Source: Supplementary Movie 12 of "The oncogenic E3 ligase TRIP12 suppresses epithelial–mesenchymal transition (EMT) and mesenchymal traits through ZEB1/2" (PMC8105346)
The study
The authors deplete or over-express TRIP12 in MCF10A, a human breast epithelial cell line, and test what this does to epithelial-mesenchymal transition (EMT) genes and to cell behaviour, including movement in a wound-healing assay.

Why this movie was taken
It tests the part played by two EMT transcription factors, ZEB1 and ZEB2. The cells stably express an shRNA against TRIP12 (shTRIP12-2) and were also transfected with siRNAs against ZEB1 and ZEB2 (siZEB1/2); a companion movie shows the same line with control siRNA. A vertical scratch was made in the cell layer with a 10 µL pipette tip, detached cells were washed off, and the cells were filmed live in serum-free medium with additives. Single panel, greyscale, no fluorescent reporter. The coloured, numbered circles and lines are tracks of individual cells, added by hand in ImageJ (MTrackJ; 15 cells per condition); colours only tell cells apart. 10X magnification, one image every 0.5 h, 46 frames, no printed clock. Scale bar 100 µm.

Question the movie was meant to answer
How do TRIP12-depleted cells move after scratching when ZEB1 and ZEB2 are also depleted: in what directions, how fast, and together or singly?

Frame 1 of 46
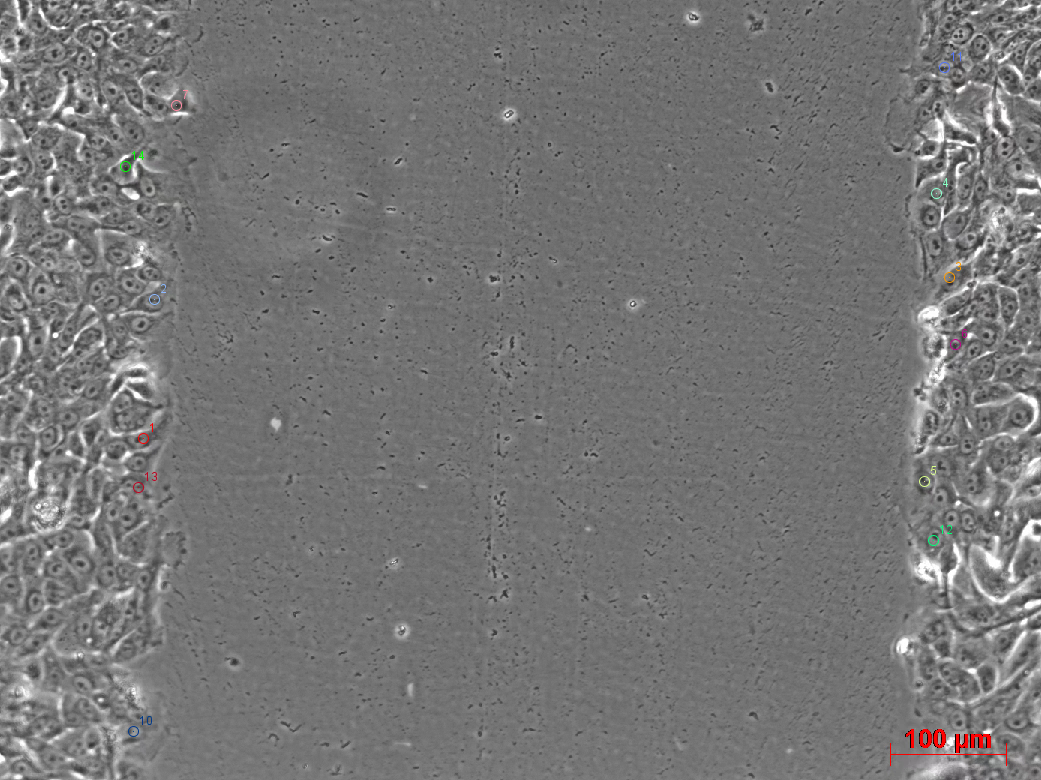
These MCF10A breast epithelial cells form a sheet held together by cadherin junctions, and the scratch has just given it two free edges. In epithelia generally, a border cell that loses its neighbours extends a Rac-driven, actin-rich lamellipodium into the space, grips the substrate through integrins and pulls followers along through its junctions. EMT can loosen that coupling: ZEB1 and ZEB2 repress E-cadherin and other epithelial genes, which can let cells leave singly. Here TRIP12 is depleted and both ZEBs are targeted too, so the movie asks whether cells still advance, how directly, and whether they keep their neighbours. Knockdown itself cannot be seen in phase contrast.

For now the sheet is freshly wounded and migration has hardly begun. The gap is about 640 µm wide and holds only debris and a few small, bright, probably detached or dying cells. Behind each edge the cells are packed and mostly polygonal, with clear nuclei and nucleoli, and the tracked cells still sit at or near the margin. The left border already has a thin, flat fringe, probably early lamellae. Parts of the right border are rounded and bright, with folded or stretched cells behind, probably tip damage, so that side may need to repair and respread first.

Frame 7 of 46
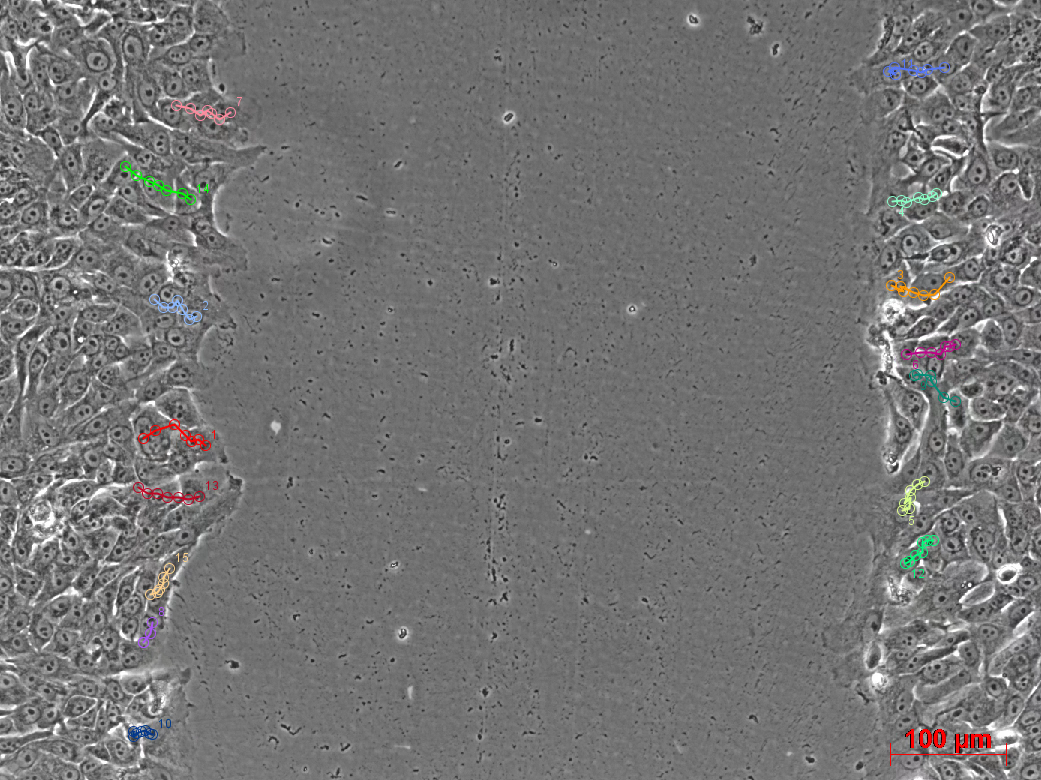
Both edges have now switched from recovering to collective advance. In 3 h most tracked cells have moved about 30–65 µm (roughly 10–20 µm/h), and the gap has narrowed to about 550–600 µm. Cells keep contact with their neighbours and none has crossed alone, so the junctions still seem to transmit traction, as expected if epithelial adhesion is retained, though this movie alone cannot credit ZEB loss.

The left margin has become scalloped. Pointed border cells, probably leaders, pull ahead, while the concave arcs between them may be under actomyosin tension. Cells 15 and 9 slide along the margin toward one such tip rather than straight into the gap; cell 10 barely progresses.

On the right, folded cells flatten and lamellae spread over the substrate, supporting early repair. Cells 5 and 12 move obliquely beside this damaged stretch, but others there nearly match the left, so damage delays the edge only locally. The bright, rounded material is carried forward with the sheet.

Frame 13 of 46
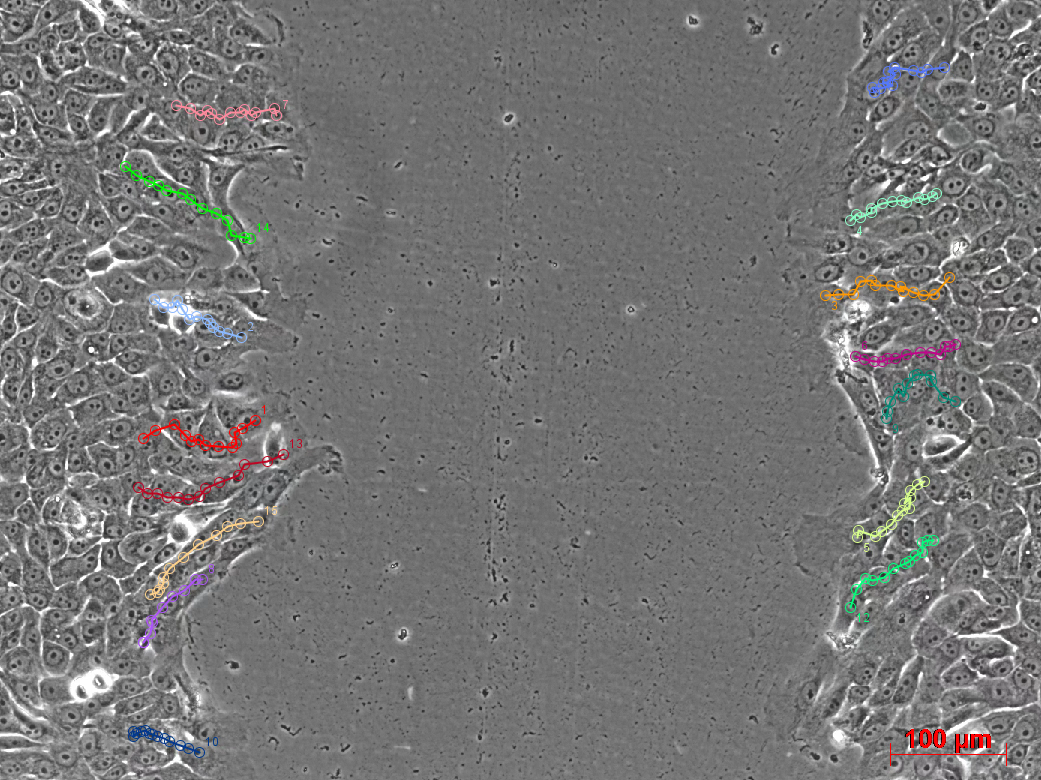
The sheet is now advancing faster and more unevenly, but still as a connected epithelium. Over these 3 h most tracked cells covered about 40–60 µm (13–20 µm/h), leaving a gap of roughly 430–530 µm, and none separated. Cell 10, almost stalled before, has joined in.

On the left, cells 13, 15 and 9 stream toward the same pointed tip. Cells 15 and 13 reach nearly 30 µm/h, elongated and parallel to the concave margin, so they probably follow traction passed from the leaders through their junctions and along a tensed edge. Bright debris several rows back was carried about 30 µm, so followers move too, only more slowly.

On the right, cells 5 and 12 sped up beside a broad new lamella. Between them and the bright debris, a long border cell with a bright, straight outer edge is held back: its lower end advanced only about 10 µm in these 3 h while its neighbours moved on, leaving a local notch. The cell is probably under tension there, after damage by the tip.

A bright doublet behind the left edge is probably a cell in cytokinesis, so proliferation may add some cells, but the tracked displacement shows that migration drives most of the closure.

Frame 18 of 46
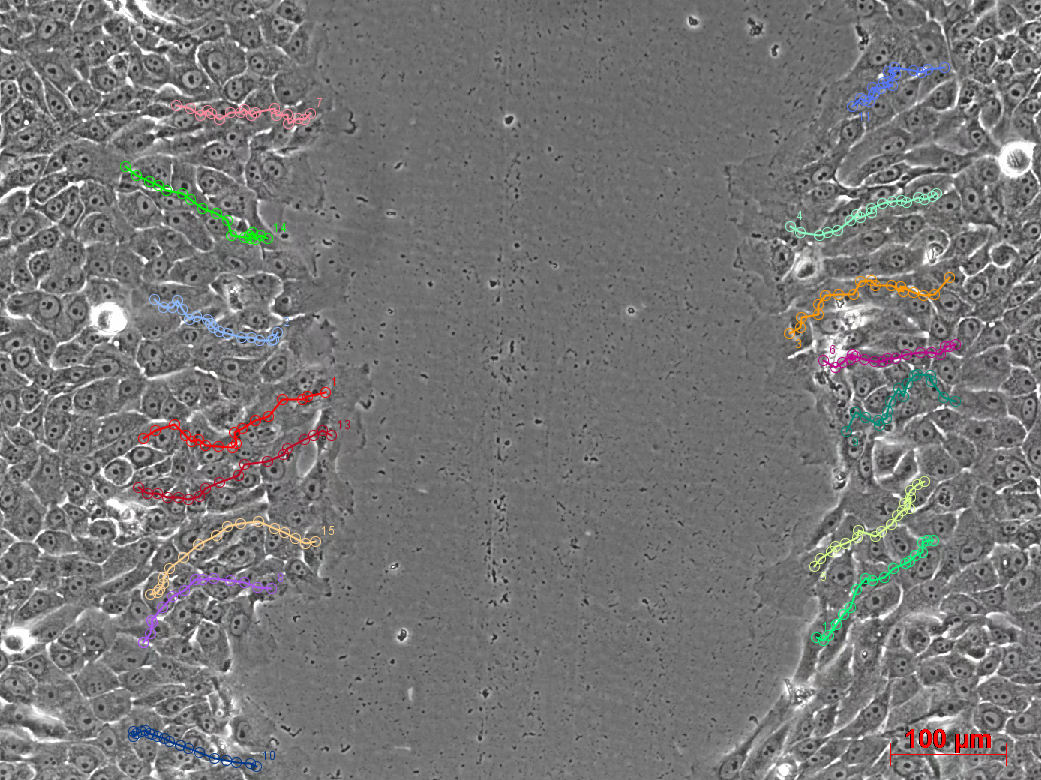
The left margin is straightening as its concave stretch catches up. Cells 9 and 15, which had been sliding along it, now turn straight into the gap at about 20–25 µm/h, and the pointed tip widens into a shared front of lamellae. The cells beside the leaders have probably polarised toward the free space themselves, so they are no longer just drawn along the edge. Cell 1 is also fast (about 26 µm/h), while 14 slows to 6. All stay in contact with their neighbours, and the gap is now about 350–450 µm.

On the right, the long border cell loses its straight bright edge as a lamella spreads out beyond it. The notch at its lower end then moves forward about 30 µm in 1.5 h. Release of a local tether would do this, and so would the cell flattening and pulling for itself; both may be happening. Cell 4 advances behind a broad lamella at about 21 µm/h.

Cells also divide without breaking the sheet: the earlier doublet respread, supporting cytokinesis, and a cell between 3 and 4 rounded, split and flattened within about 1.5 h. New rounded cells several rows back are probably in mitosis.

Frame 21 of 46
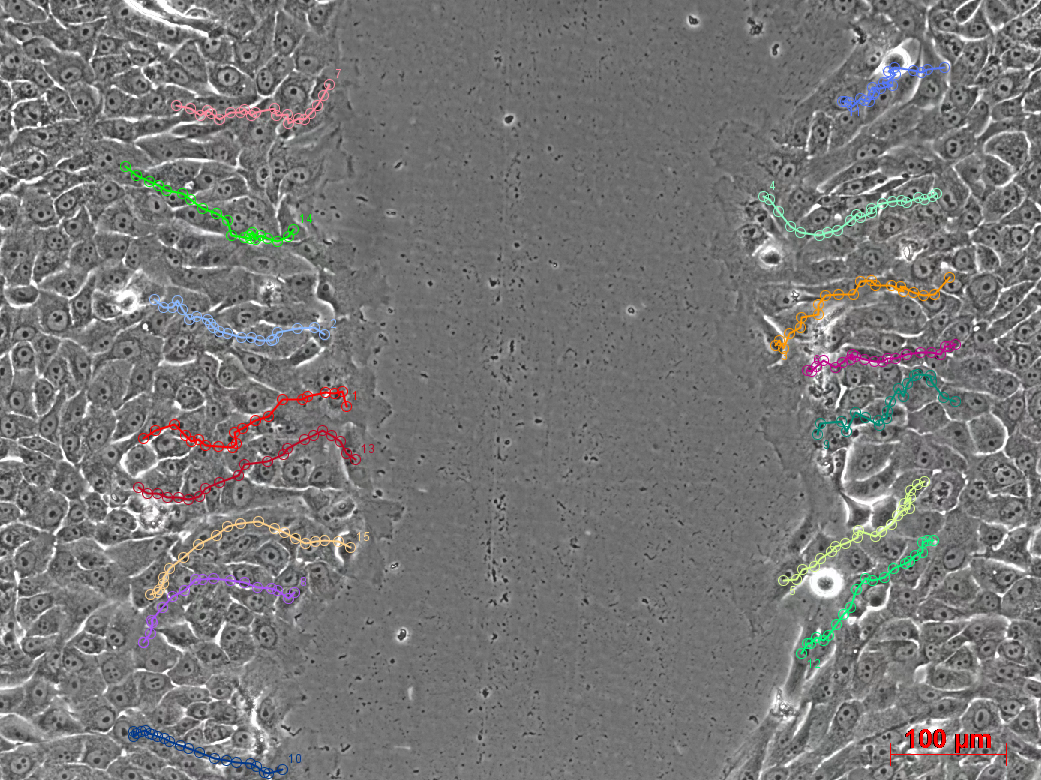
Closure continues as a connected sheet, but the border cells keep adjusting their headings. Both fronts advance behind broad lamellae, leaving about 290–390 µm. Cells 1 and 13 turn obliquely together on the left while 15 heads straight on. Cell 14 recovers to about 16 µm/h, and the tracked cell between 14 and 1 reaches about 28. Neighbours turning together fits junctional coupling with local steering by lamellae, though neither is measured here.

On the right, cells 4 and 3 diverge. Cell 4 keeps up about 23 µm/h, but 3 and 6 fall to about 10 beside the bright, damaged material. Below them a lamella fills much of the former notch.

The rounded cells behind the left edge and far right became doublets, then flattened within 1–1.5 h, supporting mitosis. New rounding appears near 5 and 12, so cells close to the front may be dividing too. One rounded cell above 5 is replaced by a concave, bright-edged area; respreading daughters or a small gap are both possible.

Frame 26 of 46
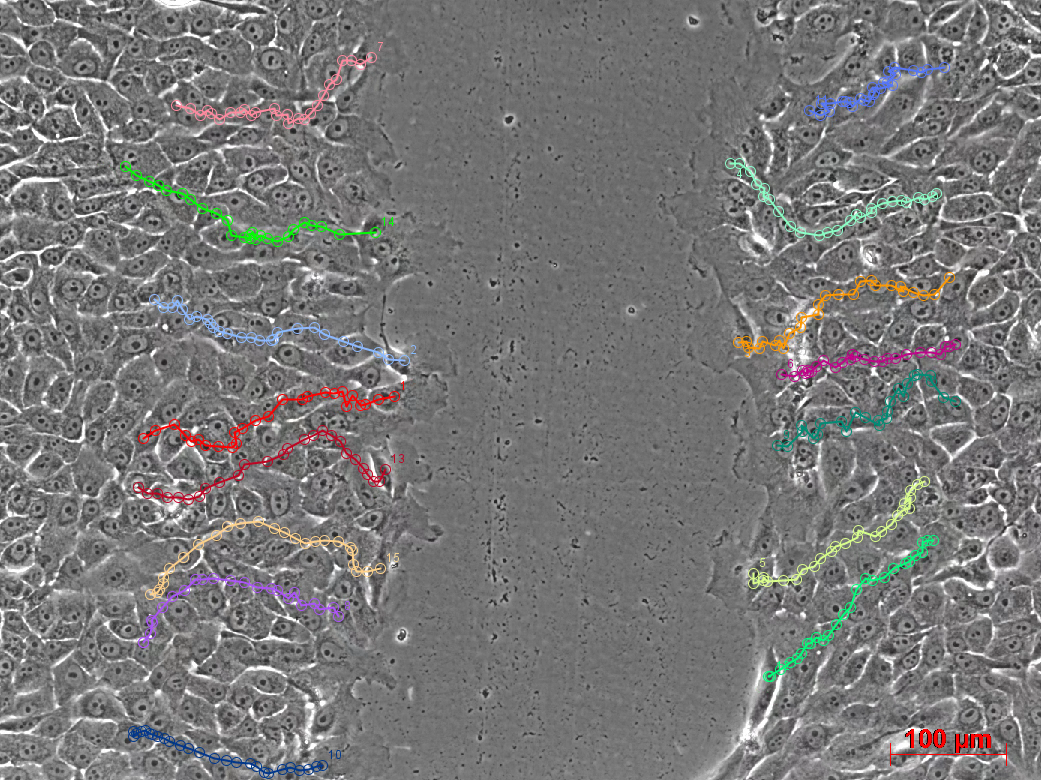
The sheet keeps closing as a unit, and the left side has developed a new leading tip. Cells 2 and 14, the fastest tracked cells at about 27–29 µm/h, head into the gap. Cell 2 angles toward cell 1, and the two converge behind a broad lamella, while 13 slows and swings back toward them. This fits border cells retuning their heading to neighbours' traction, although contact-guided lamellar steering would look similar. The gap is now roughly 235–350 µm, and still no cell has separated.

On the right, the rounded cell between 5 and 12 became a doublet and flattened within 1 h, so cells near the front do divide. The bright-edged hollow above 5 was covered within about 1 h and the notch became a lamella, showing that the opening, whether a small gap or not, was transient. Cell 5 then nearly stalls although its lamella stays spread. Cell 12 remains stretched along the lower margin beside the bright strand, where probable tension or damage still holds the edge back.

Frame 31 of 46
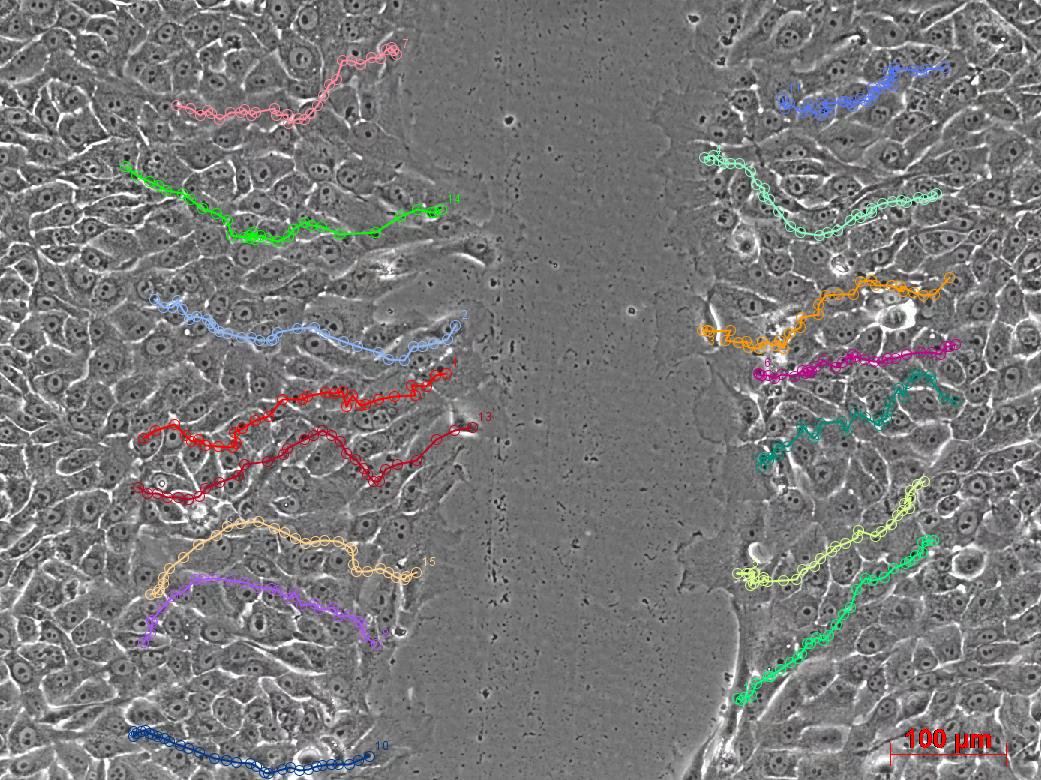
Closure has become lopsided: the left front is surging while most of the right slows. Cell 13 reverses its earlier setback and joins the leading cells at about 33 µm/h, ending at the margin. Cells 14, 2 and 1 advance at about 20–25 µm/h. Cell 2, which had angled toward 1, now swings toward 14, so the convergence of 2 and 1 was temporary. Stretched cells between 14 and 2 bridge into the new front, probably carrying traction rearward. Cell 7 slows to about 9 µm/h, so the surge is local.

On the right, 4, 6 and 11 make only about 7–10 µm/h despite spread lamellae, and 5 is almost stationary (about 2). Cell 3 (about 13) pulls ahead of the bright material, while 12 moves obliquely beside a smooth concave margin, probably still under tension. Damage and tension may explain part of the lag, but not cell 4's.

The gap is roughly 125–285 µm, with no cell separated. New rounding behind 3 suggests mitosis. A bright-rimmed cell near the start of 12's path does not: it keeps a clear nucleus with nucleoli throughout, so it is probably just bulging between its neighbours. The bright crescent above 5 could be rounding or a small gap.

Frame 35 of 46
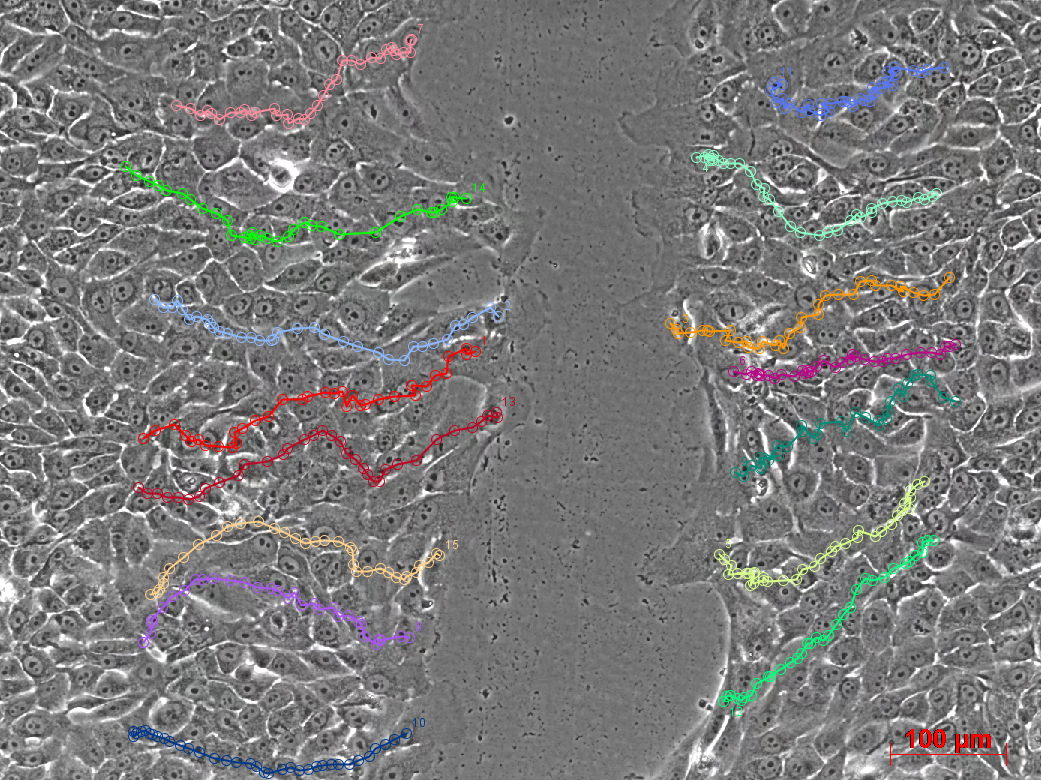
The left front's surge is easing while closure continues, so the two sides become less unequal. Cells 14, 1 and 13 slow to about 12–16 µm/h. Cell 2 stays near 19, but turns slightly at the end. Toward the lower left, cells 9 and 10 hold their pace at about 15–19, so that margin keeps contributing.

On the right, cell 5 ends its stall and moves off again at about 14 µm/h. Cell 4 is stationary for most of the interval and averages only about 6, yet the lamella beyond it extends roughly 35 µm. Protrusion there is outrunning movement of the cell body, probably because adhesion or rearward tension holds the body back. Cell 3 jumps forward, then stalls; 11 turns along the edge. Spindle-shaped border cells near 8 lie parallel to the margin, and 12's smooth arc barely moves, both consistent with tangential tension.

The gap is about 110–250 µm, with no cell separated. The rounded cell behind 3 became a doublet and flattened within about 1.5 h, supporting mitosis. The crescent above 5 vanished without a doublet, making a transient gap more likely than division.

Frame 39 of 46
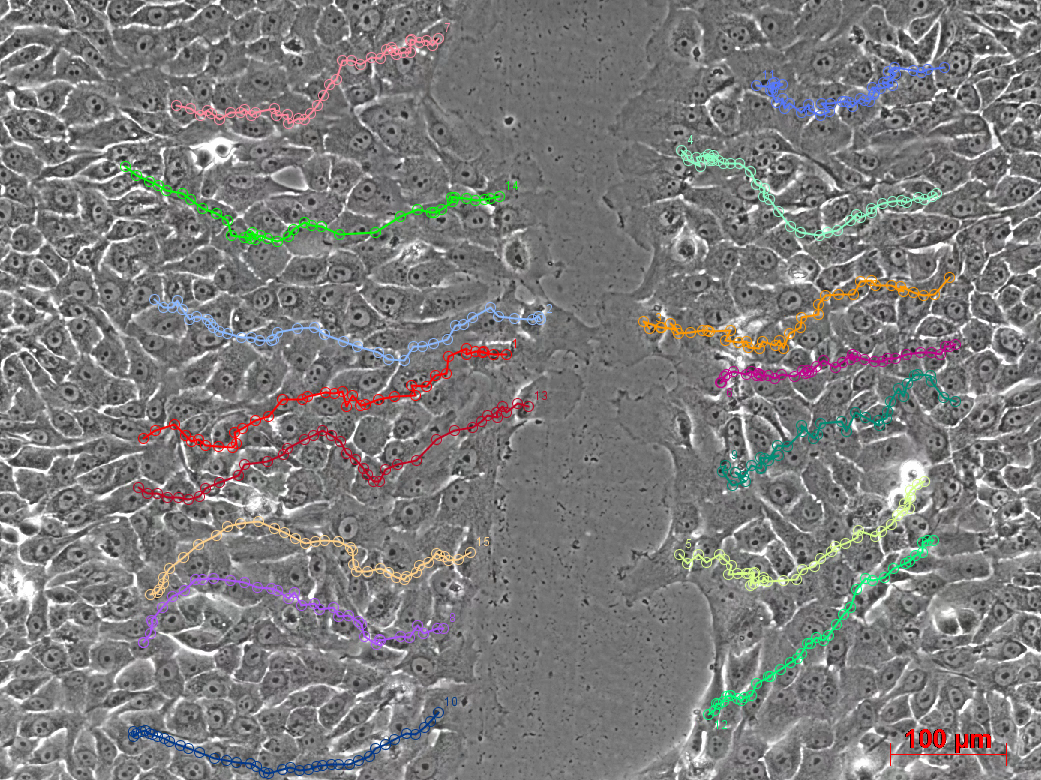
The two fronts have made first contact: lamellae ahead of cells 2 and 3 approach and meet by about 18.5 h, so a thin lamellar bridge now divides the wound into an upper and a lower pocket. Both leaders were still attached to their sheets, so this is edge-to-edge joining rather than cells crossing singly. In other epithelia, such contact locally suppresses protrusion and new cadherin junctions form. No junction can be recognised here yet, but cell 2, fast until then, has already stopped advancing in the last half hour.

The left front has become more uniform, with 14, 2, 1, 13, 15, 9 and 10 all averaging about 13–18 µm/h. On the right, cell 5 keeps going at about 17 behind a broad lamella, while 4 and 6 make only about 7. Cell 8 doubles back along the margin, and 12 creeps beside its arc, still probably under tension. The pockets remain roughly 100–210 µm wide.

Far right, a rounded cell became a doublet and began flattening within 1 h, and new doublets lie above 14 and near the start of 5's path, so divisions continue within the intact sheet.

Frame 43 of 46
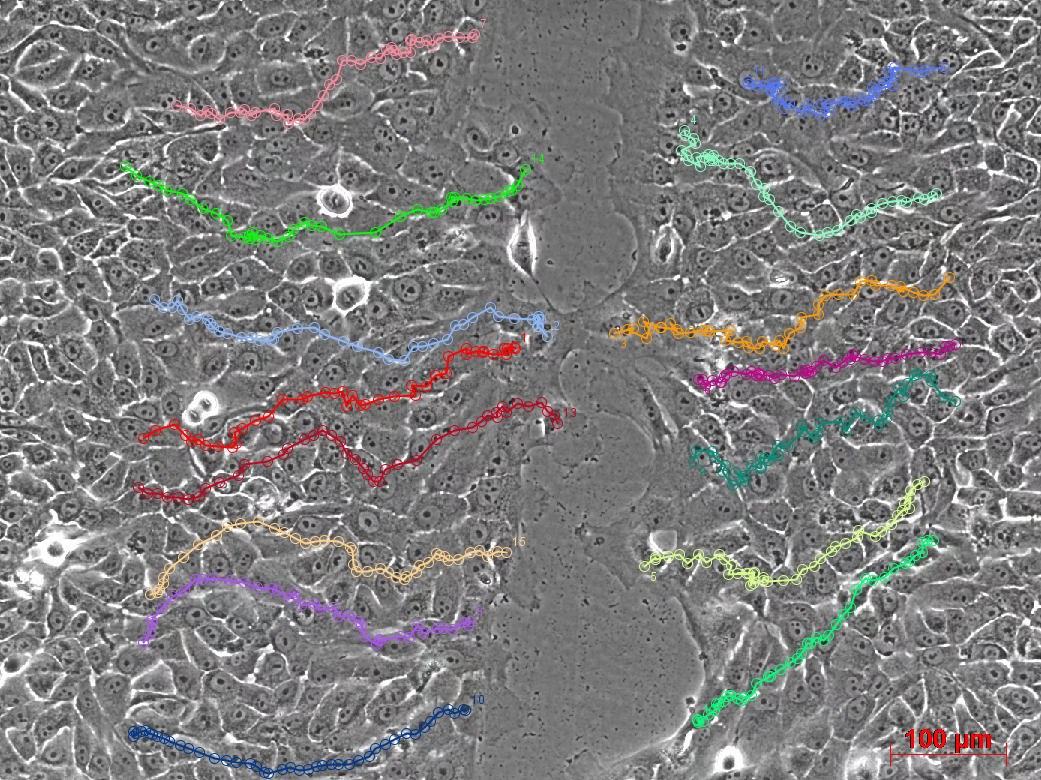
The first contact has held and widened to about 30 µm, and a second has formed: by about 20 h the lamella ahead of cell 13 meets a lamella from the right border, so the bridges now enclose a small space between them. The cells that made the first contact behave differently. Cell 2 stays put for about 1.5 h, then turns downward (about 8 µm/h overall), and cell 1 makes only about 5, as expected if contact locally suppresses protrusion; crowding could look the same. But cell 3 still advances at about 15, so the suppression is not shared by both sides. No mature junction line marks the bridge, so the seam is probably immature. Cell 13 (about 14) bends toward the lower pocket, and 14 turns sharply along the upper margin at the end.

Away from contact, 7, 15 and 5 keep about 16 µm/h, 8 picks up to 14 and 9 makes about 12, while 11 makes little headway (about 4). Cell 4 slides along its edge, and 12's arc barely moves. The main pockets are now roughly 70–160 µm wide, with no cell separated.

Divisions continue: a rounded cell between 14 and 2 became a doublet within 0.5 h, and others have rounded nearby. A bright, lens-shaped cell at the margin below 14 may be entering mitosis or contracting.

